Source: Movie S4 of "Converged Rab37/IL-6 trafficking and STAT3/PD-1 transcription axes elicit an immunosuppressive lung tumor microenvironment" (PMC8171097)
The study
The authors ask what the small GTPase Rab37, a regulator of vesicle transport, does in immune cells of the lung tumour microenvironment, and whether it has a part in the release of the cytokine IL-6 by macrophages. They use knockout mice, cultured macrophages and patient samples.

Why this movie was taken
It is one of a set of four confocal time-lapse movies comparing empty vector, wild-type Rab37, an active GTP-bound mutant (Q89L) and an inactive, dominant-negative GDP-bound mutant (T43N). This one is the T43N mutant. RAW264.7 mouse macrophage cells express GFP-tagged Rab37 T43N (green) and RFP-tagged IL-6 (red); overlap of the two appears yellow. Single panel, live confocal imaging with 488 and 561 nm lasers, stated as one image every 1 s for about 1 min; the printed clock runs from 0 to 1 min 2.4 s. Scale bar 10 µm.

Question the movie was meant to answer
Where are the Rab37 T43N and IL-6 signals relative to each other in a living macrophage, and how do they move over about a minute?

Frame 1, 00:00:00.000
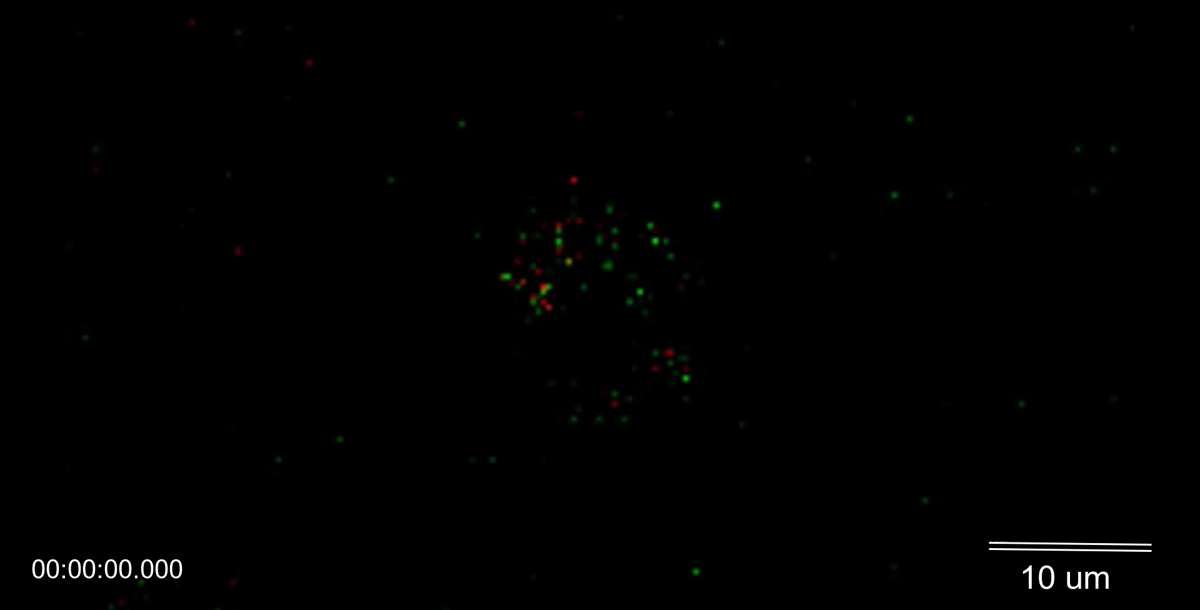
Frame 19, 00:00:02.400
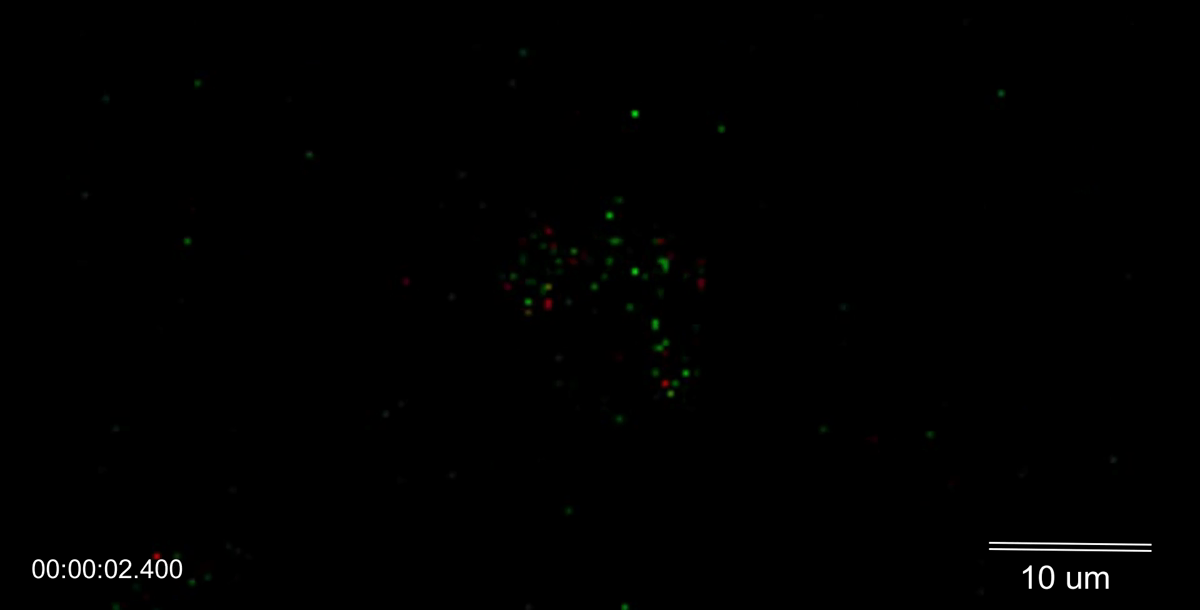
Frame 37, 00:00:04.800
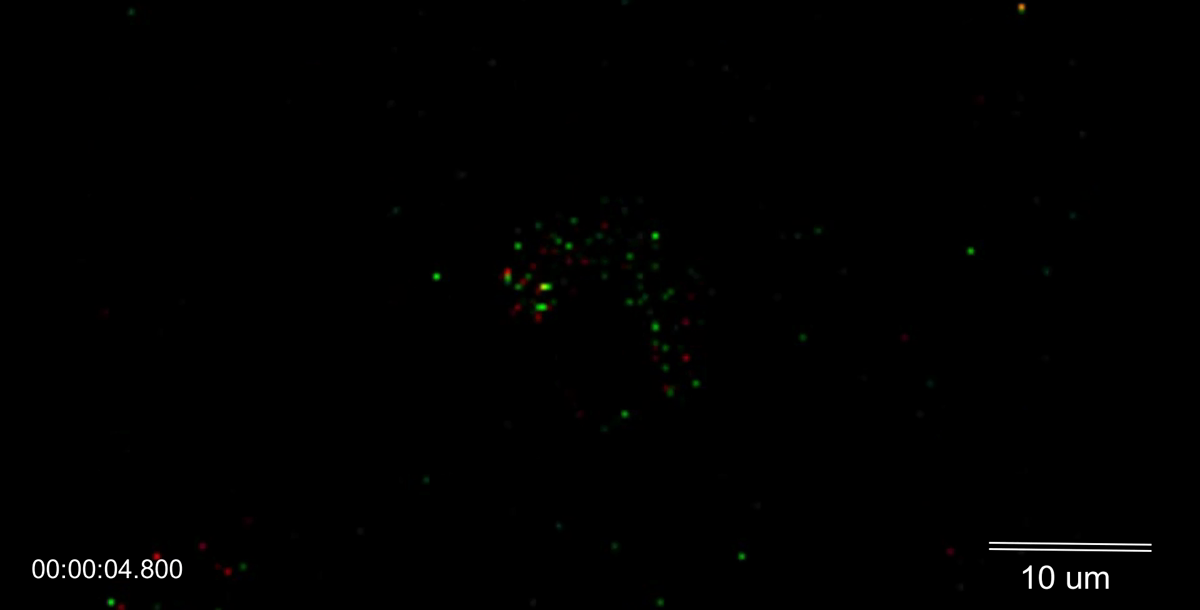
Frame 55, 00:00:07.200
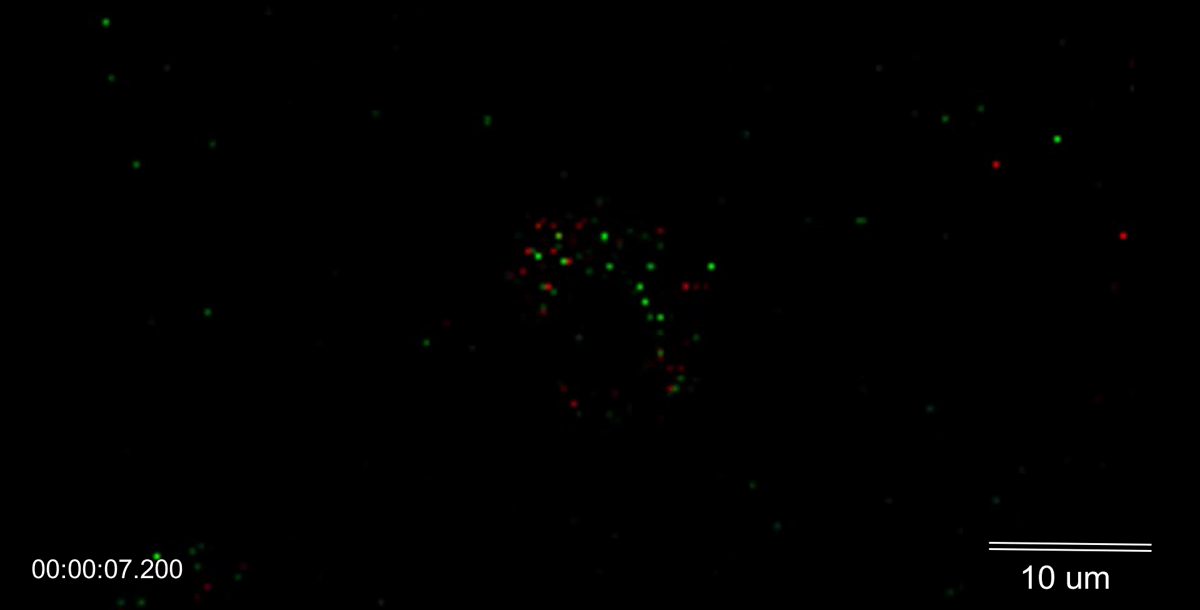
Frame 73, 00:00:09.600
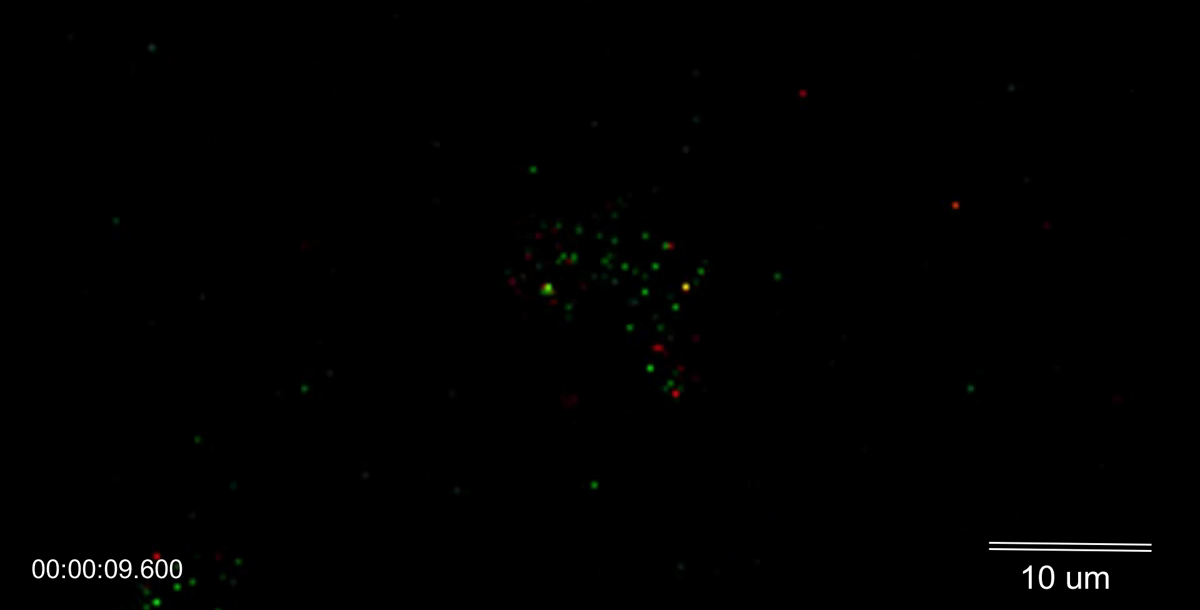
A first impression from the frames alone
Apparent lack of overlap in single images is largely sparse sampling, and averaging raises IL-6/Rab37 T43N agreement. Seen in frames: most dots carry one label in any image and turn over as quickly as specks outside the cell, yet the same few sites give both labels again and again. The correlation recorded in the notes rises from about 0.42 in single images to 0.76 in the minute average. Inference: frame-by-frame counts of mixed dots would underestimate association, most strongly in the noisier movies. The low single-image overlap for T43N need not mean that GDP-bound Rab37 is excluded from IL-6 compartments. This bears directly on the comparison the movie was made for. Part of the rise is expected because averaging also recovers shared coarse cell shape.

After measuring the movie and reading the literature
Sparse photons hide shared red and green sites
In this very dim movie of one macrophage most coloured dots behave like detector specks, so single images make the two labels look separate although the minute average shows they largely share the same spots; but the one empty-vector control cell does the same, so this does not show that inactive Rab37 travels with IL-6.

The paper uses this movie to say that inactive Rab37 (T43N) and IL-6 sit in distinct compartments. One cell this dim cannot carry that statement, but it does not show the opposite either.

The limits come first. In the single empty-vector cell, noise-corrected agreement (0.80) equals that in the single T43N cell (0.84; difference -0.01, interval -0.20 to 0.19). WT stays higher than T43N (difference 0.16, 0.02 to 0.33); Q89L is unresolved. WT and Q89L also keep more mixed dots after thinning. So part of the reader's refutation test is met, and nothing here is specific to Rab37. The intervals cover patches within a cell, not cells.

The observation itself holds. The movie has 53 distinct images, and each dot is about one original 0.3 µm pixel. Of 741 green runs in the cell 78% last exactly two images, and of 185 outside 91%. Two-image averaging of random pulses gives that pattern, so most dots cannot be followed as vesicles. A few long red runs are exceptions.

With so little light a label hardly resembles itself: three images apart, red matches red at 0.28, green matches green at 0.20, and red matches green at 0.20. Averaging raises agreement from 0.42 to 0.76, and it rises in all four confocal movies. Cell outline does not explain it: a 0.6 µm shift leaves 0.13 and rotation about zero. In a simulation with this brightness, fully shared sites give single-image correlation 0.435 and mixed fraction 0.097; separated sites give 0.23 and 0.007. The movie gives 0.424 and 0.088. Low single-image overlap is thus what shared sites would look like. Yet fully shared sites would average to 0.92, not 0.76, so sharing is partial.

Why sites are shared is untested. Green specks outside the cell carry a fifth of their value in red, and unmixing lowers T43N to 0.75 with a wide interval. Free GFP should be diffuse, but the empty vector is granular with an empty middle. Colour mixing, autofluorescence or shared cytoplasm could serve for all constructs.

The source shows chosen stills without an overlap measure; a T43N yellow dot is unarrowed. Figures 2E and S2 add no noise test. Noise-corrected colocalization is established, and PMC9618187, opened, gives similar warnings for macrophages. What remains is an ordinary caution about one panel. Unlabelled and single-label controls, longer exposure and many cells would decide.

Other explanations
1. Cell outline or coarse shape as main cause: against, shift, rotation and high-pass tests. Under 5%.
2. Colour mixing or bleed-through as the full cause of sharing, about 20%. For: outside specks leak 0.16-0.19 green into red; same-time residual correlation outside (0.385) is as high as inside (0.336). Against: with 0.2 unmixing T43N is still 0.75, though the interval is wide, 0.43-0.89. Spectral bleed-through is untested: no single-label movie.
3. Autofluorescence or construct-independent granules and cytoplasm as a major contributor, with or without mixing, about 45%. For: EV green is granular with an empty middle (0.005 in 56 gap pixels, 2.3 in the cell, 0.014 outside), unlike expected diffuse free GFP (general knowledge; that the gap is nucleus is inferred). Against: WT is higher than T43N. No unlabelled cell.
4. T43N truly on IL-6 compartments: not excluded, no positive support, since EV equals it. 12%.
5. T43N truly separate from IL-6, as the paper says. Strict exclusion is contradicted in this cell by a check and by repeat sites, if the channels report the labels. A weaker form, less sharing than WT, fits 1 of 1 pairs of cells.
6. Fast vesicle turnover in place of noise: lifetimes match empty-background specks. Under 5% for most dots; a few long red runs may be real.

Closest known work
Nearest opened: PMC9618187 (passages), pitfalls of colocalization in macrophages: noise, resolution, bleed-through, too few cells. Same warning; different cargo, no Rab37. It cites Adler, Pagakis and Parmryd 2008, replicate-based noise corrected correlation (J Microsc), which I did not open; by its title and general knowledge it is the same principle.
PMC3084741 (passages): time-lapse confocal plus restoration for true colocalization; other method and proteins.
PMC8690922 (passages): same group, CHI3L1; few mixed vesicles in EV and T43N; no noise correction in the passages read.
PMC5244660 (abstract only): correlation can be high for different organelles, a caution against over-reading 0.76.
Left as new: only the application to these four movies, and that T43N and EV cannot be told apart after correction.

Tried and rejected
Fixed-threshold jump detection failed on Q89L; the nine-frame step, largest at the same phase in all four movies, was used. Random half-splits share the two-image averaging, so gapped time blocks replaced them. Lag-wise correction gave T43N 0.83 and 0.92 and EV 0.85 and 0.93 (lags 3 and 6), consistent. Unmixing at 0.3 lowered all values, with T43N and EV still lowest. Automatic hole masks failed in three movies; convex-hull gaps were used. Thinning breaks same-time leakage, so its single-image values (0.30 WT, 0.32 Q89L) are not compared directly with T43N's 0.42. Simulation matched same-label repeatability only roughly (0.22/0.22 against 0.28/0.20; excluded maps 0.27/0.40). Slow drift not corrected.

